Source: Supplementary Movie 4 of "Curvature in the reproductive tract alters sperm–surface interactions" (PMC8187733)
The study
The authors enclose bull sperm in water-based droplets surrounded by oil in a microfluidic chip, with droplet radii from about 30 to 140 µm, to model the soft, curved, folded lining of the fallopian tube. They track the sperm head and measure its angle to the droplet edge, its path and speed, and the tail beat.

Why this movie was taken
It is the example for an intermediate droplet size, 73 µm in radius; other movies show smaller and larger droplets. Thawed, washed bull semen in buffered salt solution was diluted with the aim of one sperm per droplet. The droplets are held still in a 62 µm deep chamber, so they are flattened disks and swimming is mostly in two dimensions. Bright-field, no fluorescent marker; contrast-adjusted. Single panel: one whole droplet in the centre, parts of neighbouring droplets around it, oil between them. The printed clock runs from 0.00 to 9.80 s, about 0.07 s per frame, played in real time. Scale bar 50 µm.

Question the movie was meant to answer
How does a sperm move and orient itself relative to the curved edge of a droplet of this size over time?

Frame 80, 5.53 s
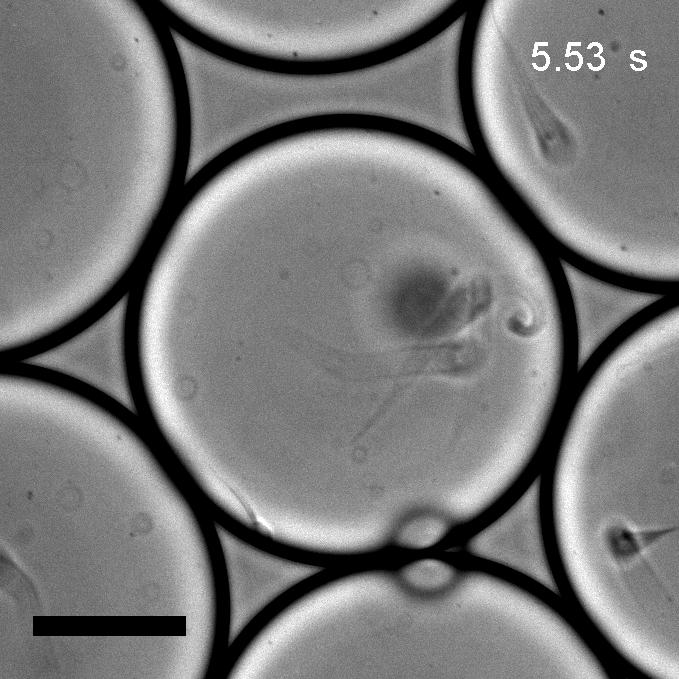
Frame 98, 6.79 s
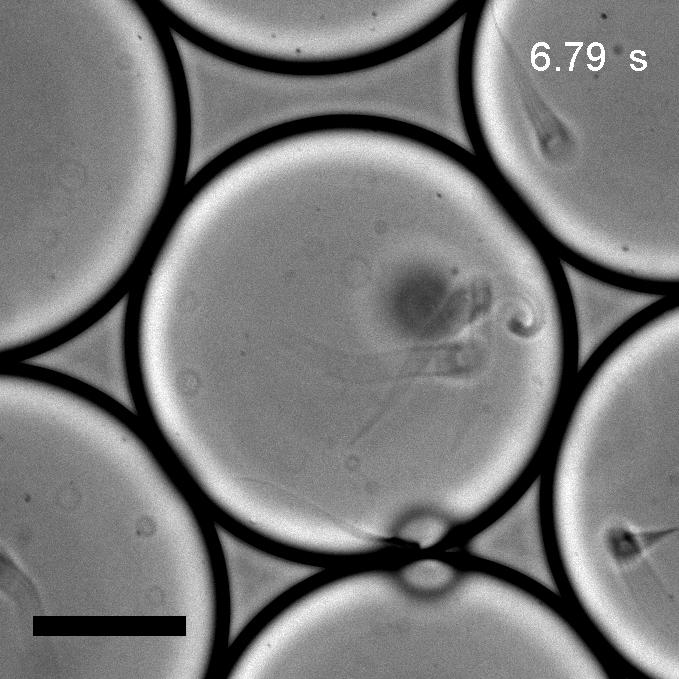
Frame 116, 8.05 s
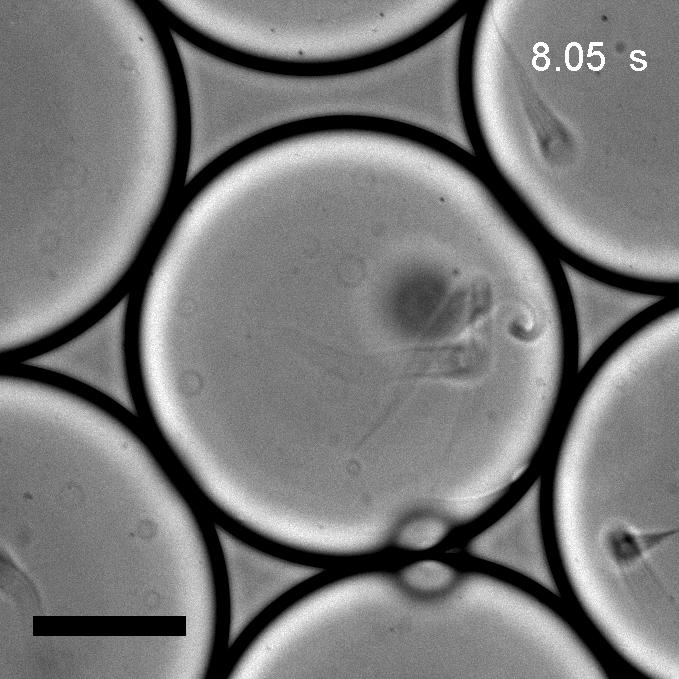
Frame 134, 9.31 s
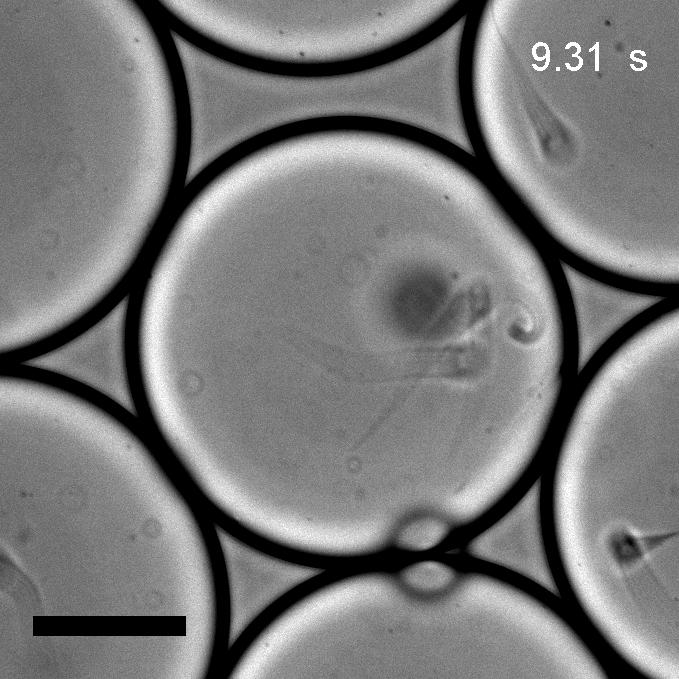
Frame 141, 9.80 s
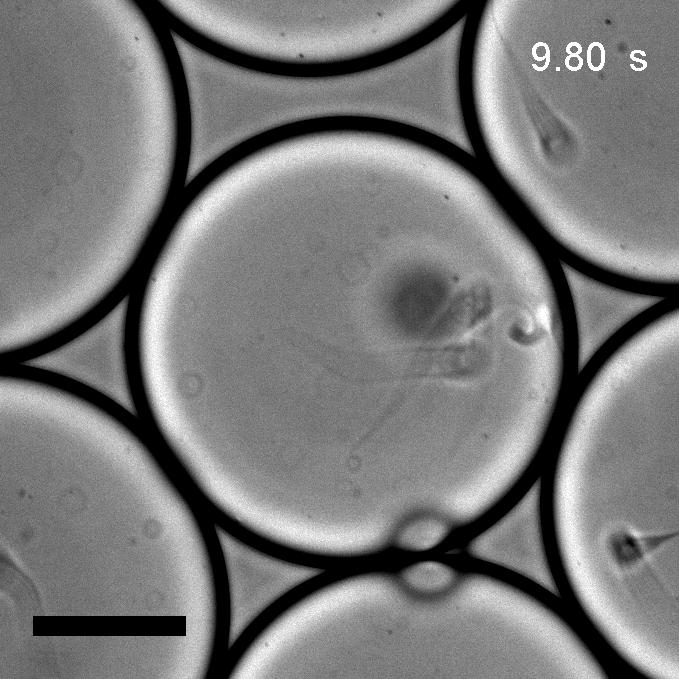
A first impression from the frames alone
The head returns to the wall far too fast for curvature alone, so recapture looks like active reorientation within the stroke. Seen: at 8.68 s the bright, broad head points roughly 25° into the droplet and lies about 6 µm off the edge. A narrow neck or tail runs back toward the wall, so the rear seems nearer the wall than the head. The notes report the head back at the edge in the next frame (0.07 s), with similar events at 7.42 and 7.98 s. Inference: a cell swimming straight at 25° inward in a 73 µm circle would meet the wall again after a chord of about 2 x 73 x sin 25° = 62 µm. At about 37 µm/s that takes more than 1.5 s, roughly twenty times longer than observed. So the instantaneous head axis is not the swimming direction, and the concave wall does not simply catch an escaping cell again. The stroke, the roll or contact of the neck or tail with the wall must swing the head back. This means a single-frame head angle is a poor measure of wall alignment, and a beat-averaged cell axis would be better.

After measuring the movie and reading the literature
Sperm head briefly swings off droplet wall
In one bull sperm circling inside a droplet, four clear inward turns of the head each ended within one frame while the cell kept moving along the edge, so the momentary head angle was not the swimming direction; the source paper already labels such turns as departures, and their cause cannot be resolved at this frame rate.

What cannot be settled comes first. The cause of the head's return is untested, because neither the tail beat, the roll, nor the point of wall contact is resolved at this frame rate. Figures 4 to 6 and several supplementary plots remained unopened when the call budget ended.

A bull sperm circles a 73 µm droplet, mostly pressing its head against the edge. The first reader saw the head turned into the droplet at 8.68 s and back one frame later, and argued that this is too fast for curvature alone.

The observation holds. At frame 125 the head is 5.3 µm deep, its axis 31° inward and its neck toward the wall; the frames on either side show it at the edge. The head is more than 3.3 µm deep in 8 of 141 frames, but only four of these (8, 107, 115, 125) are steep, at 23 to 31°.

In 4 of 4 steep events the front of the cell is at the wall in the next frame, and net motion over five frames is within 10° of the tangent. A straight chord would take 22 to 28 frames. For this cell, the momentary head axis is not the swimming direction. The milder events are less tidy: net motion is up to 25° toward the wall, and the tracked blob sometimes switches between head and neck.

'Active reorientation' is not shown. An ordinary head swing with the beat is the likeliest cause, about 65%: the excursion is of the order of the paper's lateral head displacement, 7.0 µm, and of 5.7 µm in another study. Three things speak against certainty. Most head positions here spread less than that value. The paper's beat-cross frequency at this size is only 2.3 Hz, though slow filming could lower it. And 5 of 8 events fall in the last 35 frames, where the cell is slowest. Tail contact remains a live rival.

Of two other independent recordings, the 110 µm droplet shows milder inward turns, at most 10°; the 40 µm droplet shows none, on only eight usable detections. Movies 5 and 6 are the same frames under two clocks, and printed-clock speeds fall well below the paper's, so times in seconds are doubtful; frame counts are not.

The source paper already reports the event. Fig. 1e labels a Departure followed by an Attack in what looks like this droplet, although its panel times do not match the movie. Departure of 5 ± 3% there compares with at least 4.3% here. What remains is a caution from four events in one cell that single-frame head angles need not show a change of course.

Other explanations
1) Tail or neck contact with the wall levers the head. For: neck runs to the wall in frames 107, 115, 125; the paper names tail contact as an orienting factor. Against: nothing separates it from the beat. As main cause about 20%; untested.
2) Local or slow cause: shape of the lower-right edge, or a slow roll cycle. For: 5 of 8 events in the last 35 frames, spaced 7-10 frames, with slower travel. Against: frames 8, 22 and 41 lie elsewhere; sampling alone could give the spacing. About 8%.
3) Optical rim or focus artefact. For: contrast flips, clipped heads, tracker switching. Against: in 107, 115 and 125 a bright head with neck lies clear of the dark ring. About 5% as full cause.
4) Straight departure and geometric recapture: 1 frame against 22-28 in 4 of 4 steep events. Under 2%.
5) Sensed, wall-triggered response: no test here; under 5%.
Clock: Movies 5 and 6 are the same frames stamped 0.07 and 0.045 s. Printed-clock speeds, 36.7 µm/s here and about 24 µm/s in Movie 5 (from 0.957°/frame), are well below the paper's VAP of 67±5 and 70±7. Slow cells or a wrong clock; not decided, and it affects seconds but not frame counts.

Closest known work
PMC8187733 (source, opened, read in part): same event, labelled as departure and return; leaves only the frame-count argument that the turn is not the swimming direction. Nearest outside paper opened: PMC4667638 (passages): sperm in bulk rotate the head, ALH 5.69 µm and BCF 18.8 Hz, slithering cells within 1 µm of a surface 1.71 µm; same lateral swing, flat glass, no wall angle per frame in what I read. PMC8387022 (passages): rolling lets bovine sperm with asymmetric beats progress and follow walls; same idea that the average course differs from the momentary stroke. PMC4354980 (abstract only): rolling tied to the beat straightens averaged paths in mouse sperm. Left as new: a remark from four steep events in one cell.

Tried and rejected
Whole-movie median background gave false tracks in frames 1-15 through droplet drift; replaced by a running median. A general claim that all departures run along the tangent: narrowed, 4 of 7 within 10°. A general '6 µm swing': narrowed, 2 of 7. Head width as proof of roll: rejected, edge heads are clipped. Angle of the returned head: rejected, hidden. Movie 5/6 matching on the wrong index failed; by file number all 12 tested frames matched. Movie 2 'inward' hits rejected by eye. Search for surface-scattering papers did not return the expected one, so it is not cited. Not possible: resolving the stroke. Not done: neighbouring sperm, Movies 3 and 7, remaining figures; no calls were left at this revision.

